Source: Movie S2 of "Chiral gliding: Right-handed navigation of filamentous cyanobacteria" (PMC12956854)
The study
The authors film filaments of the cyanobacterium Lyngbya lagerheimii, flexible chains of cells that glide on surfaces and can reverse direction, and ask how the physical environment (fully hydrated volume or agar surface exposed to air) affects their gliding. They combine microscopy with simulations and a physical model.

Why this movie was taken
It is part of the basic droplet experiment. Filaments are mixed into a droplet of a few microlitres placed on an agar substrate in a Petri dish; in the paper's standard preparation the droplet is 0.7% xanthan in BG-11 medium (not confirmed for this file). Single panel, greyscale, inverted phase contrast microscope, no fluorescent marker. The large circle is the droplet, the area around it is the agar surface, and the thin dark lines are filaments. No treatment or genetic change is mentioned. There is no clock or scale bar in the frames shown; frame interval and scale are not stated.

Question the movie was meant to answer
What shapes and paths do gliding filaments take inside the droplet and on the agar around it, and do these differ between the two environments?

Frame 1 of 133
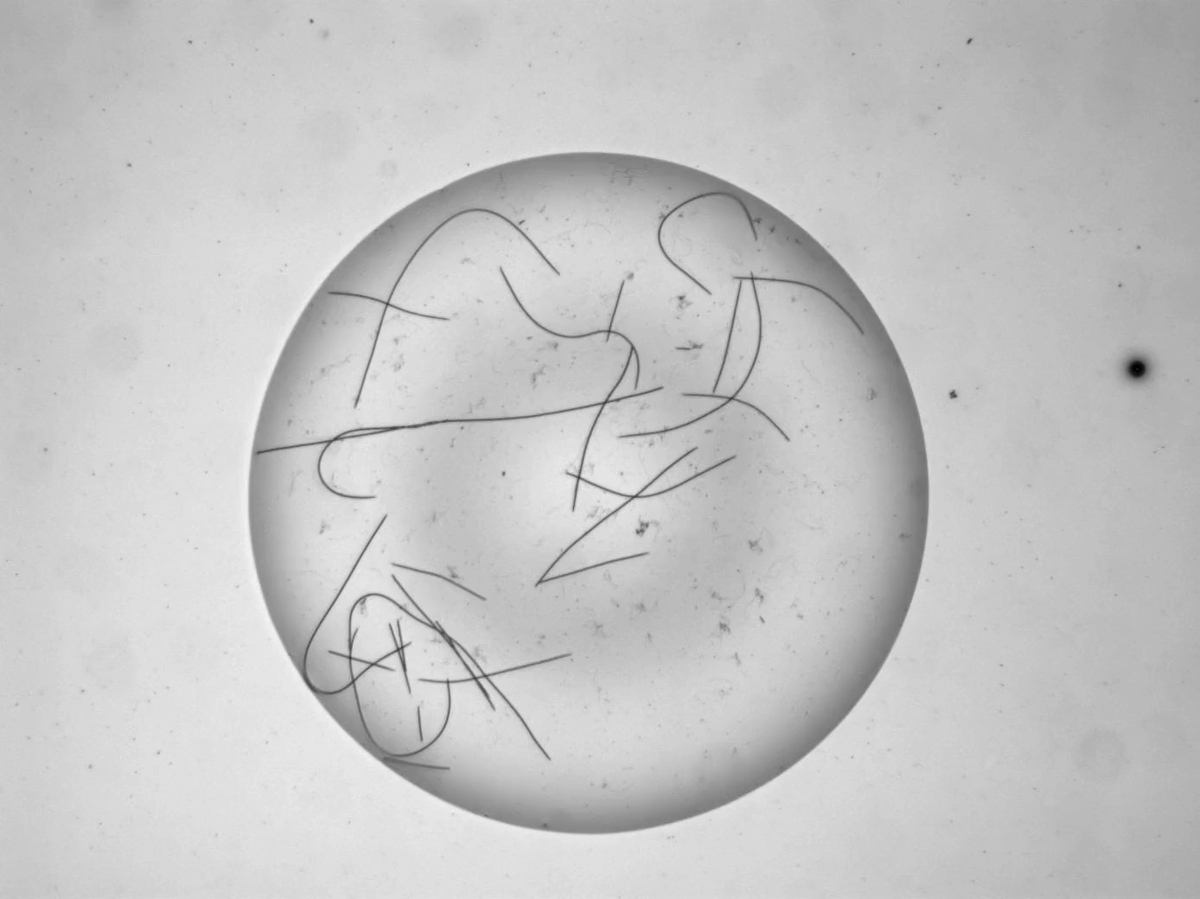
Each thin dark line is a Lyngbya filament, a single-file chain of cells that moves as one flexible rod. In related filamentous cyanobacteria, gliding needs contact with a surface or other support and involves secreted slime, with type IV pili implicated in several species; how the cells generate thrust is still debated. The cells must agree on a direction, and when they switch together the trailing end becomes the leading end.

The experiment offers them two habitats. Inside the droplet a filament is fully surrounded by liquid, probably thickened with xanthan, whereas on the open agar it would lie in a thin water film, where capillary forces could press it down and resist sideways movement. The droplet's edge is the barrier between the two.

At the start every visible filament is inside the droplet, and the agar carries none, nor any obvious trails. Lengths vary widely. Short filaments are nearly straight, while several long ones hold smooth arcs or U-bends, as expected of an elastic rod bent by thrust, drag or obstacles. Some curve beside the edge, and one long filament reaches it with its tip, so the boundary may already be deflecting them. Many cross or run alongside one another. A single frame cannot show which are gliding, or whether mixing set these shapes.

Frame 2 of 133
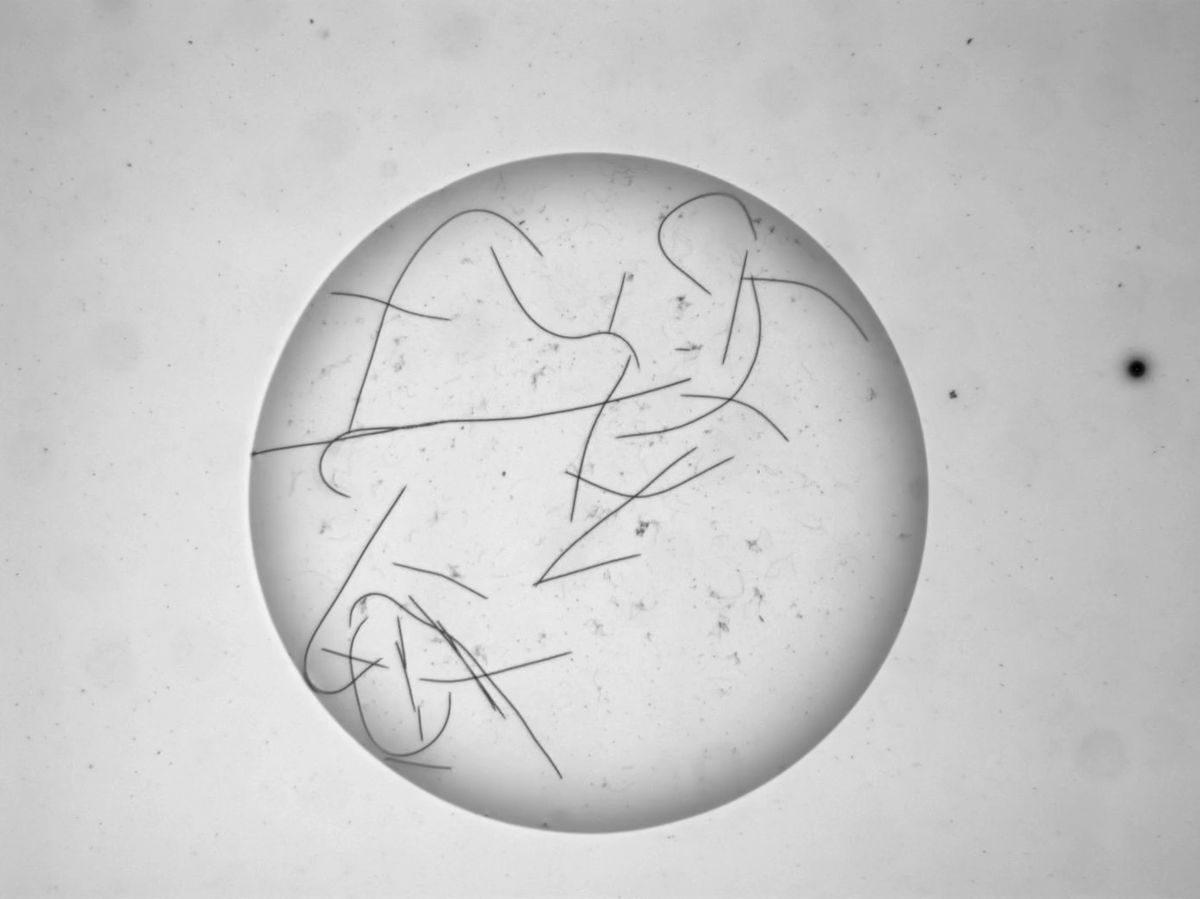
Many filaments are gliding lengthwise, each probably driven by cells pushing in the same direction, and their bodies closely follow the path of the leading end. In the large arc on the upper left, one end advances while the other withdraws by a similar amount and the bend stays in place; the S-shaped filament does the same in the opposite direction. That fits axial thrust, with sideways slip resisted by the viscous medium or contact with the agar floor. It argues against drifting liquid, because neighbours move different ways while several others, including the bent filament near the upper right edge, barely move. Those may be stalled, between reversals or inactive, so curvature alone does not show active gliding.

At the left edge, the long filament that touches the rim is heading inward: its inner end advances about as far as free gliders move, while its rim tip stays almost in place. Probably a short end was folded or held at the margin and is being drawn straight. The agar remains empty. In the lower left, the apparent loop proves to be two filaments, now separating at their ends. No reversal can be judged from one interval.

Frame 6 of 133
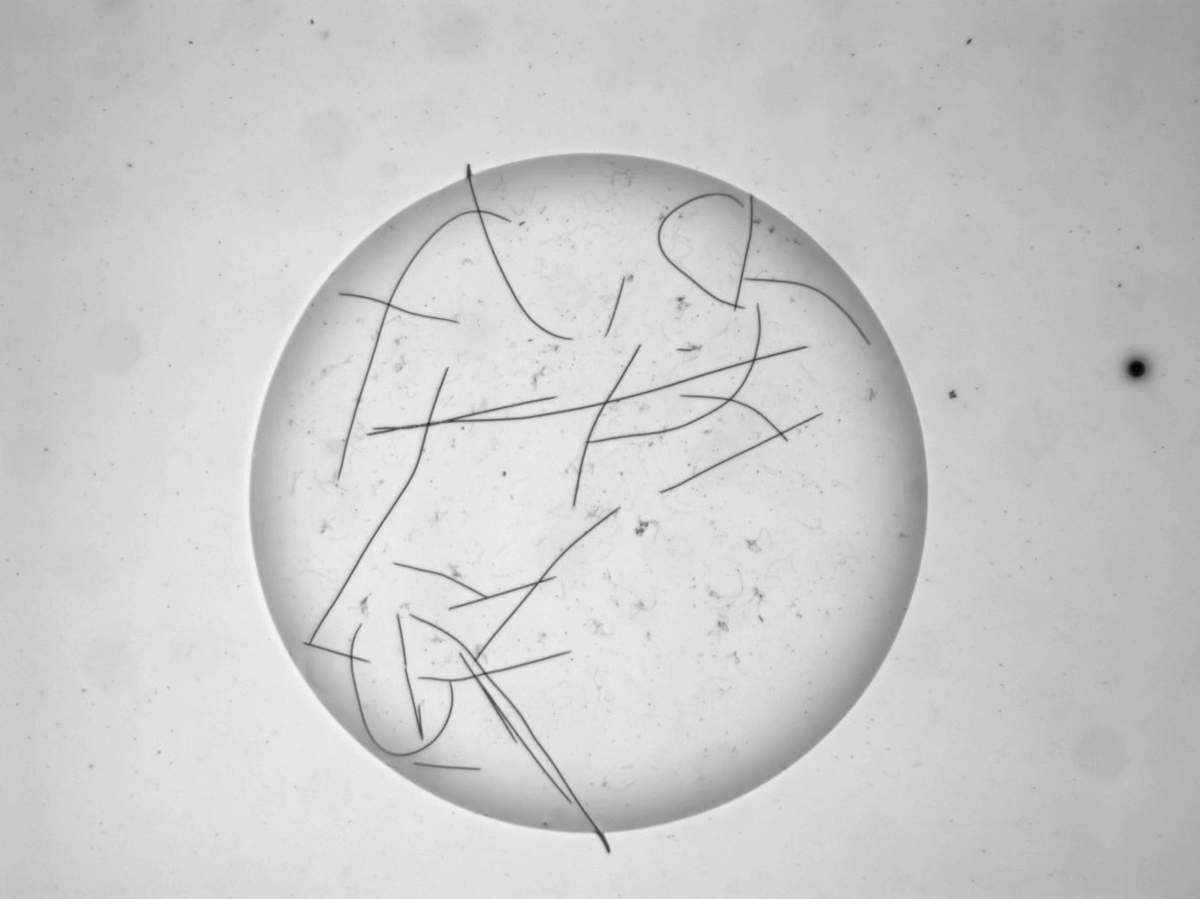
Filaments gliding outward now meet real resistance at the droplet's edge. The long filament at the bottom advances steadily until its tip reaches the rim, then the whole body slows to roughly half its speed as the tip pokes onto the agar, the first clear exit. The former S-shaped filament stops with its tip barely past the upper rim, and a short straight one halts at the edge farther to the right. Surface tension at the liquid's margin probably opposes each tip, though greater friction on the exposed agar could also contribute.

The long filament that touched the left rim pulls clear of it and glides across the droplet, its inner end leading. It was already heading inward, so this is no evidence that edge contact makes filaments reverse.

Inside, gliding filaments draw themselves out of their bends: the U-bend at the lower-left edge and the hooked filament at the left have largely straightened as their bodies slid through the curves, so those shapes recorded paths rather than fixed cell curvature.

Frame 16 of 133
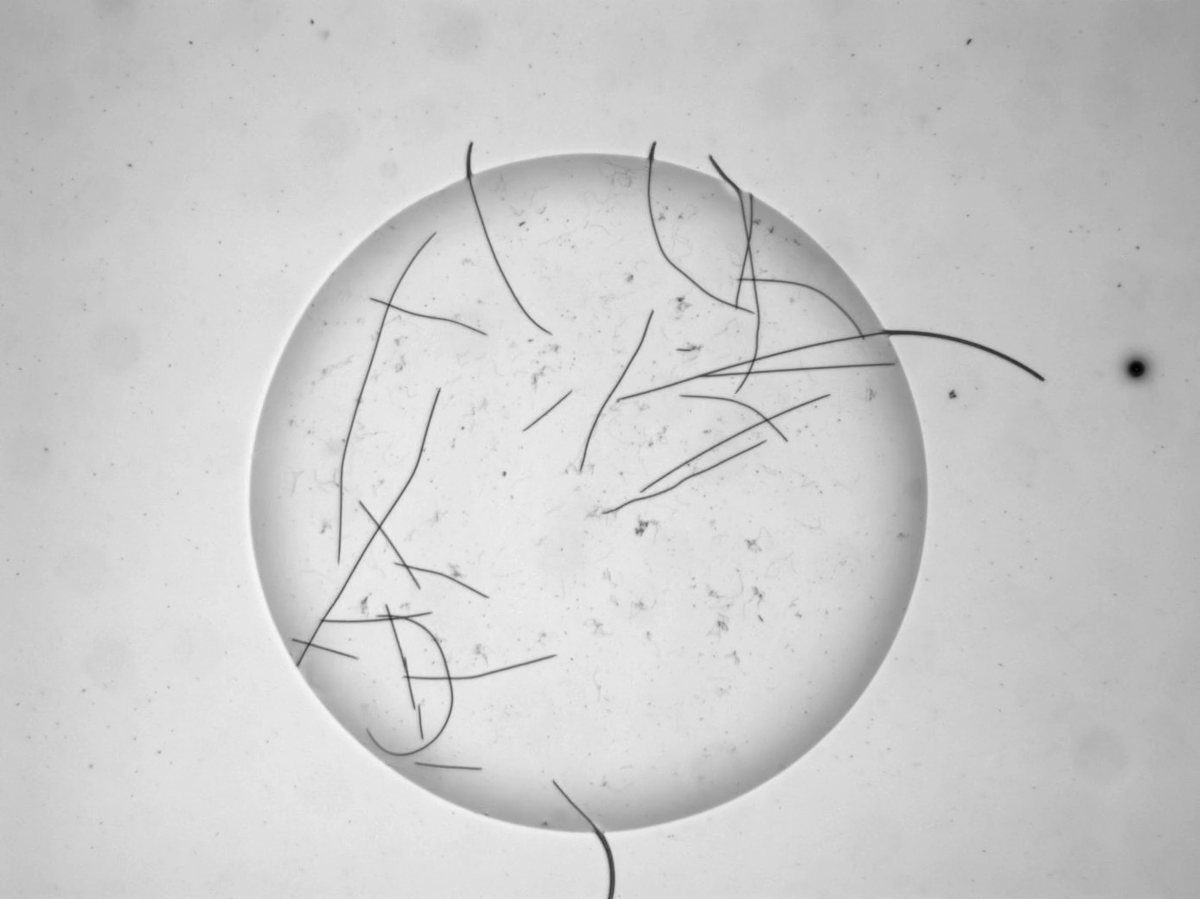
The edge now behaves as a barrier that filaments can overcome: several have pushed out onto the agar. The long filament that pulled away from the left rim has crossed the whole droplet and leaves at the right; it slows to roughly half its speed as its tip crosses, then speeds up again with more of its body outside, which favours a local barrier at the liquid's margin over sustained agar friction. At the bottom, a second filament follows the first out through the same spot, perhaps using its wetted track. Outside, both the right and bottom paths curve clockwise as viewed. That may mean thrust is biased to one side on agar, but two examples are few.

Reversal does not need edge contact. The lower-left filament that had drawn itself out of its U-bend glides inward, turns back well inside the droplet and slides along its own path to the rim. The upper looped filament also slides backward and then forward, but this time its leading end heads straight to the rim and just beyond, so filaments are not bound to old tracks.

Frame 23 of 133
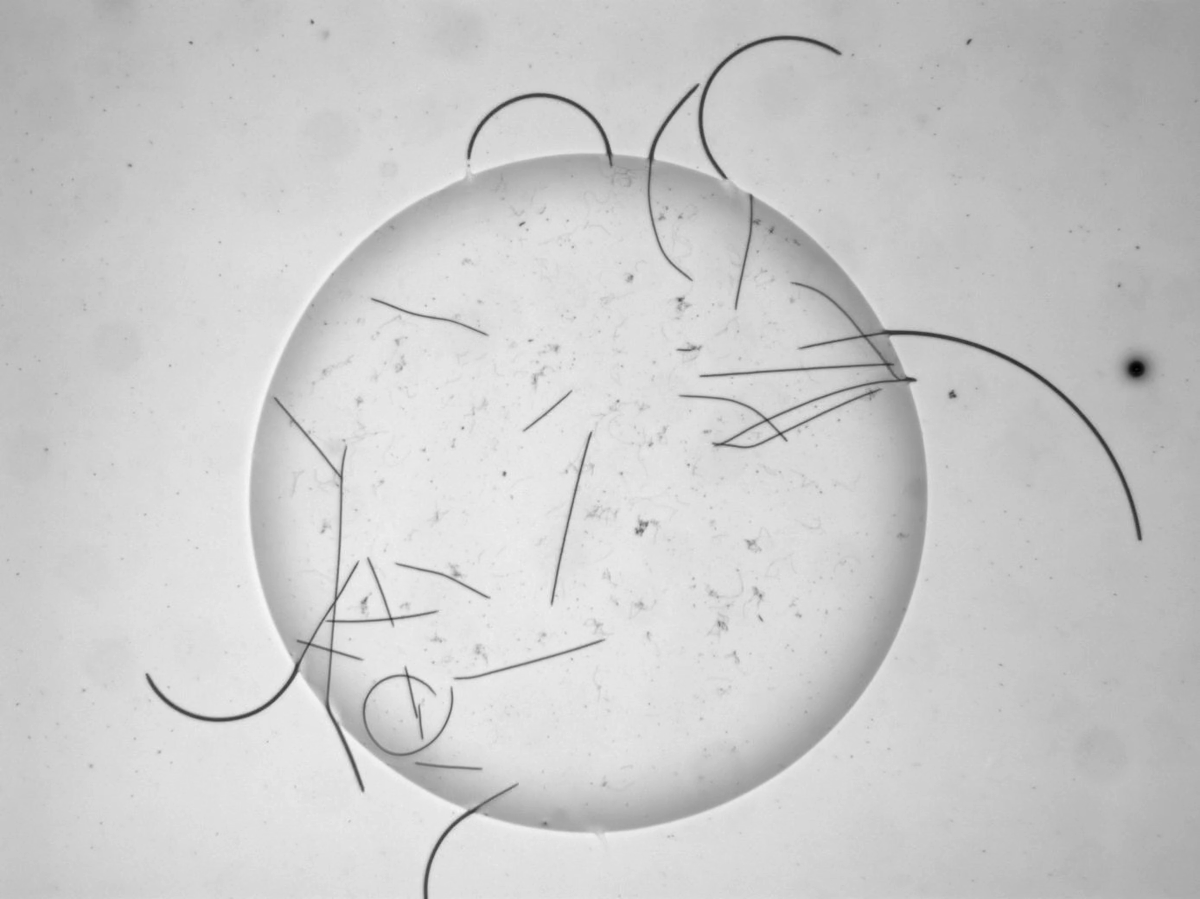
The agar now produces a consistent behaviour: once outside, filaments curve clockwise as viewed, along smooth arcs. The right-hand filament, all three at the top and the earlier lower-left exit share this turn, while the newest lower-left exit shows too little path to judge. Arc size differs between filaments, but the shared handedness favours a built-in bias over chance obstacles. In related cyanobacteria filaments rotate as they glide, so rotation against the agar might add a sideways push, with capillary pressing strengthening the grip; rotation cannot be resolved here.

This turning brings filaments back. The upper-left one leaves completely and arcs round to touch the rim again, and another, probably an earlier bottom exit, re-enters the droplet and runs straighter inside.

Most interior filaments remain straight or gently bent, but one near the lower-left edge winds clockwise into an almost closed loop. Tight turning is therefore not exclusive to agar, although the nearby edge may have deflected it.

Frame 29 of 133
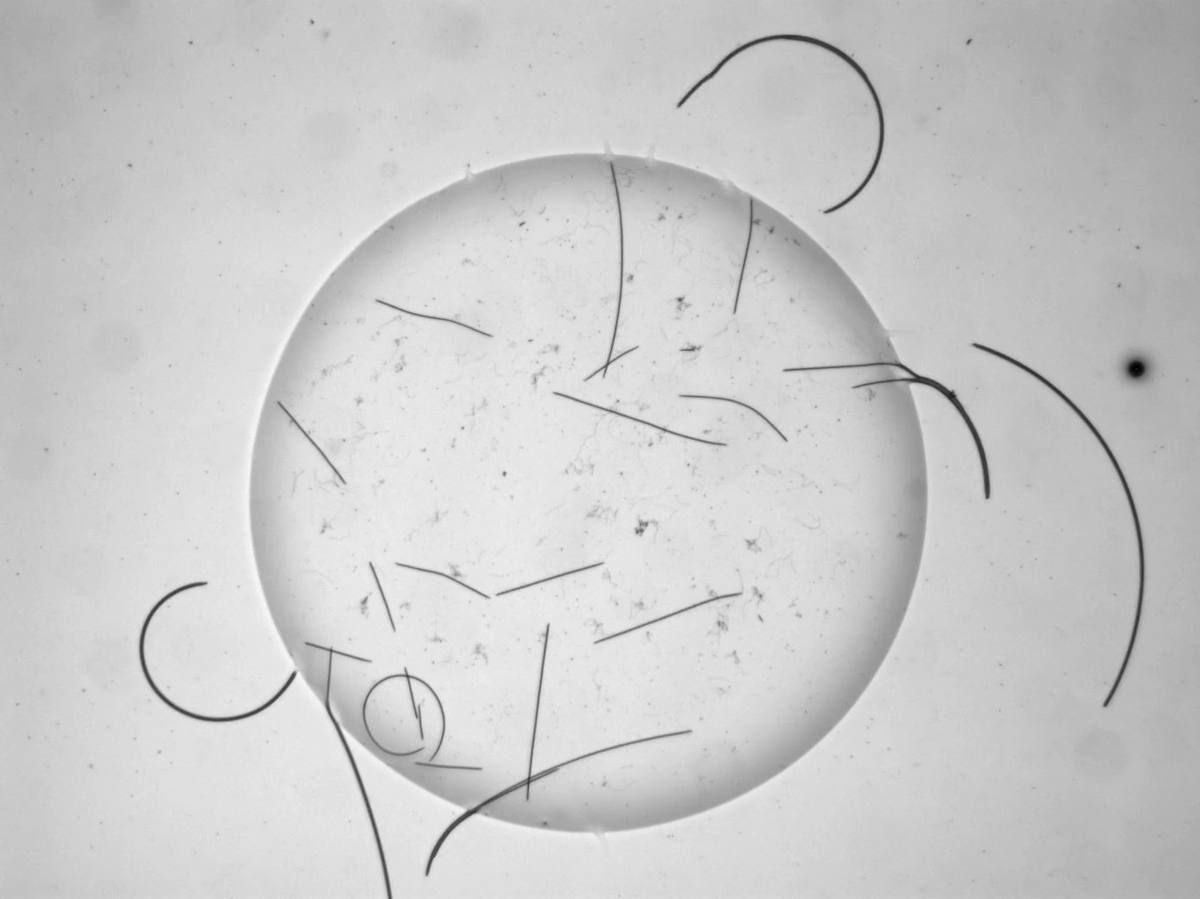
The agar bends gliding filaments and the droplet lets them straighten, now seen within a single body. The upper-left filament slides from its agar arc back into the droplet and becomes only gently bent as each part crosses, so the arc was imposed by the surroundings rather than fixed in its cells. Clockwise turning on agar continues, but its tightness varies: one lower-left filament now draws most of a circle, while its neighbour bends only slightly.

Filaments also share routes. On the right, a second runs along the rim and joins the first at its exit, and a third is beginning to follow; at the top, one filament merges into another's arc. Capillary attraction, wetted slime tracks or both could guide them. Small marks left at crossing points suggest the liquid's margin is disturbed there, perhaps easing later exits.

Two exceptions remain: a short filament stays stalled at the upper-right edge, and the interior looper keeps circling clockwise.

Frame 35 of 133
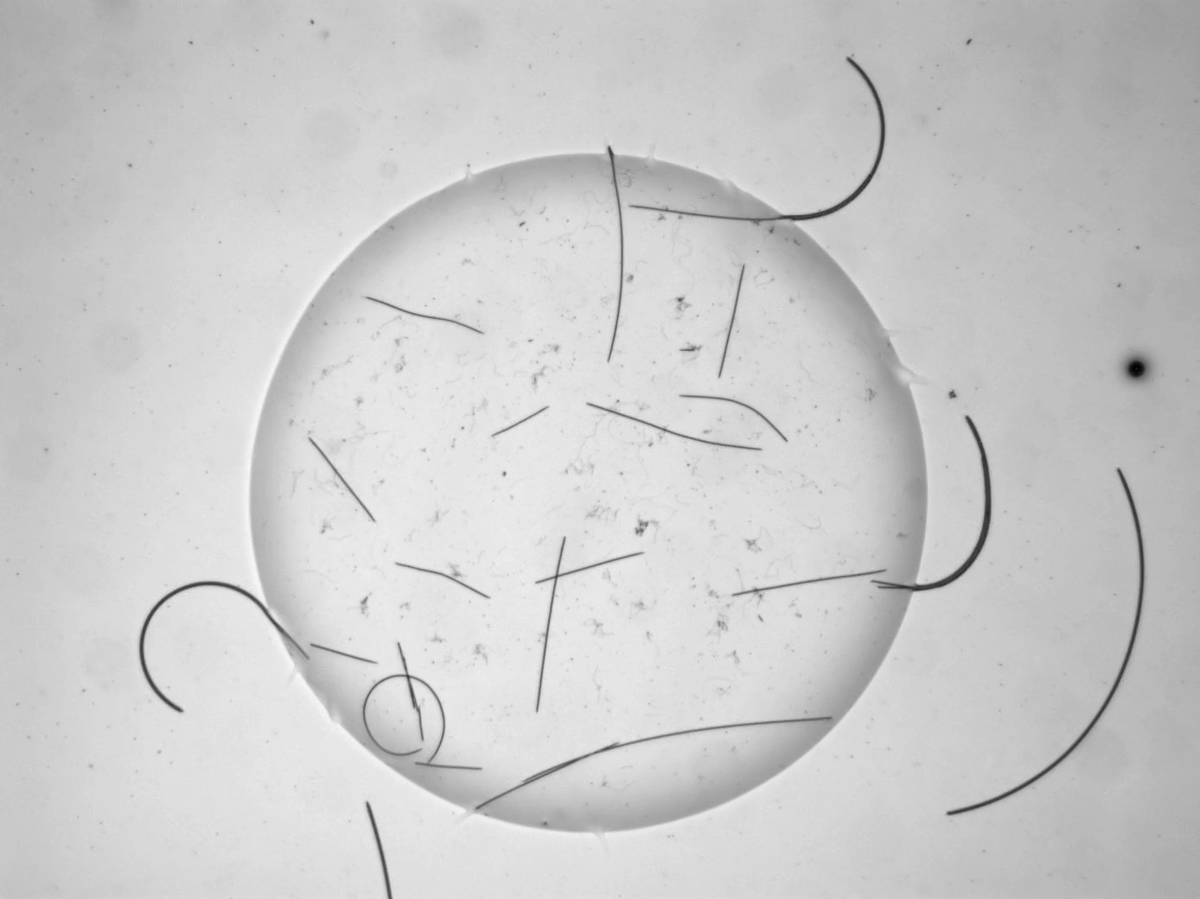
Capillary forces on the agar now look like the best explanation for filaments sharing a route. The three right-hand filaments lay apart inside the droplet, closed into one bundle on the agar and swept clockwise back to the rim, where the first two tips spread apart as soon as they were in liquid. A shared wetted track could hold them together outside, but permanent adhesion would not let them separate. Filaments at the top and lower left also return from clockwise arcs and straighten inside, while the bottom pair withdraws its tails from the agar. So the turning bias carries many leavers home, although the far-right filament and one lower-left leaver stay out on wider paths.

Reversals continue. The long upper filament backs away, reverses well inside, then slows as its tip re-crosses the rim, whereas a lower one reverses at the edge. The stalled upper-right filament finally slides inward. The interior looper, which had been winding clockwise, stops with its loop almost closed, so its coil is now a held shape.

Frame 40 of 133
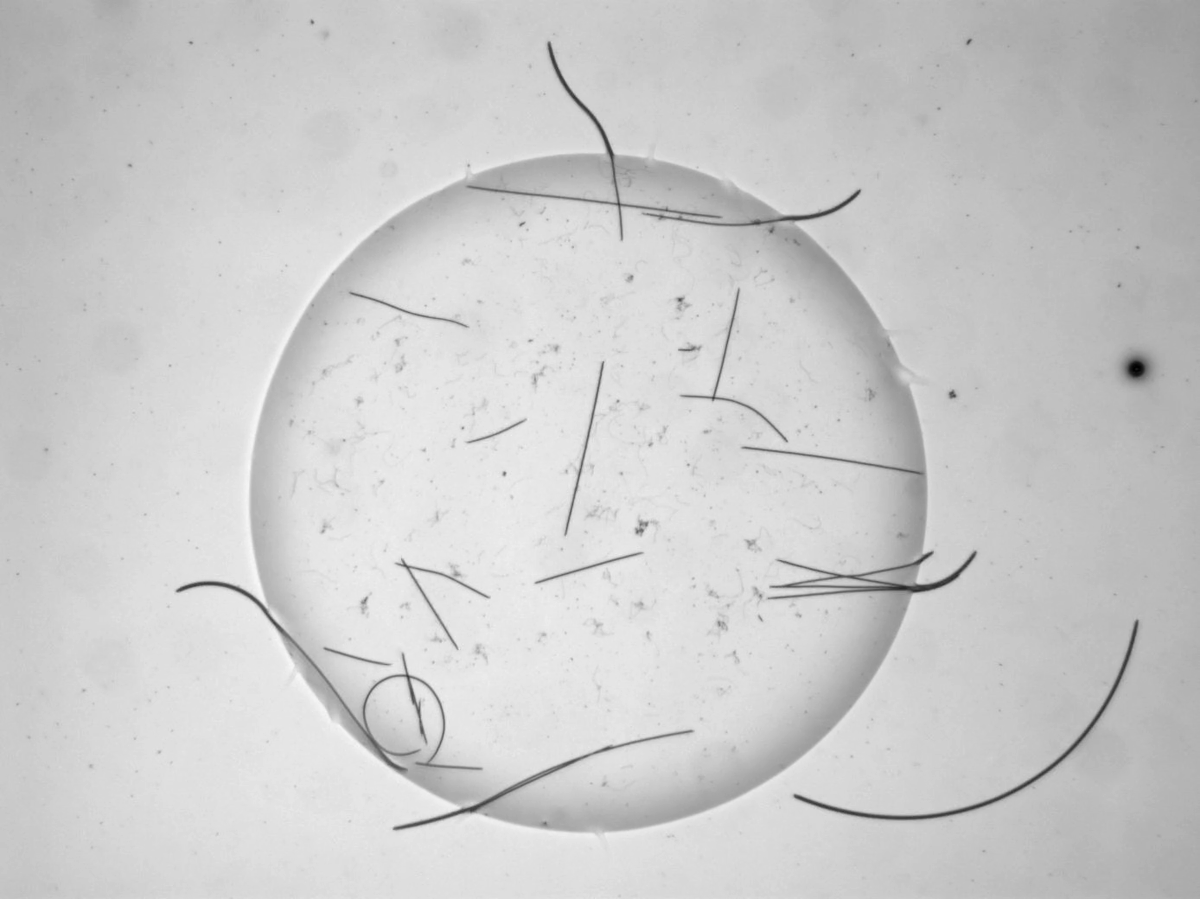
Filaments returning from the agar keep coming free of one another once in liquid. The right-hand bundle now fans into three inside the droplet; at the upper right, a returning pair also comes apart, the leader wholly inside and straight while its partner trails along their shared arc. This adds to the case for capillary grouping over permanent adhesion. The far-right filament's wide clockwise path is also bending back toward the droplet.

The margin does not resist every exit equally. A right-hand filament stalls there before poking out, whereas a long filament at the bottom glides out beside its neighbour with little slowing, probably helped by the neighbour or by an already wetted exit.

The long upper filament shows track memory and turning bias in one body. It leaves through the crossing where it had earlier come in, and its tip first runs counterclockwise back along its own old arc; then it leaves that arc and bends clockwise onto fresh agar, giving an S-shape. The interior coil and the short bent filament remain stationary.

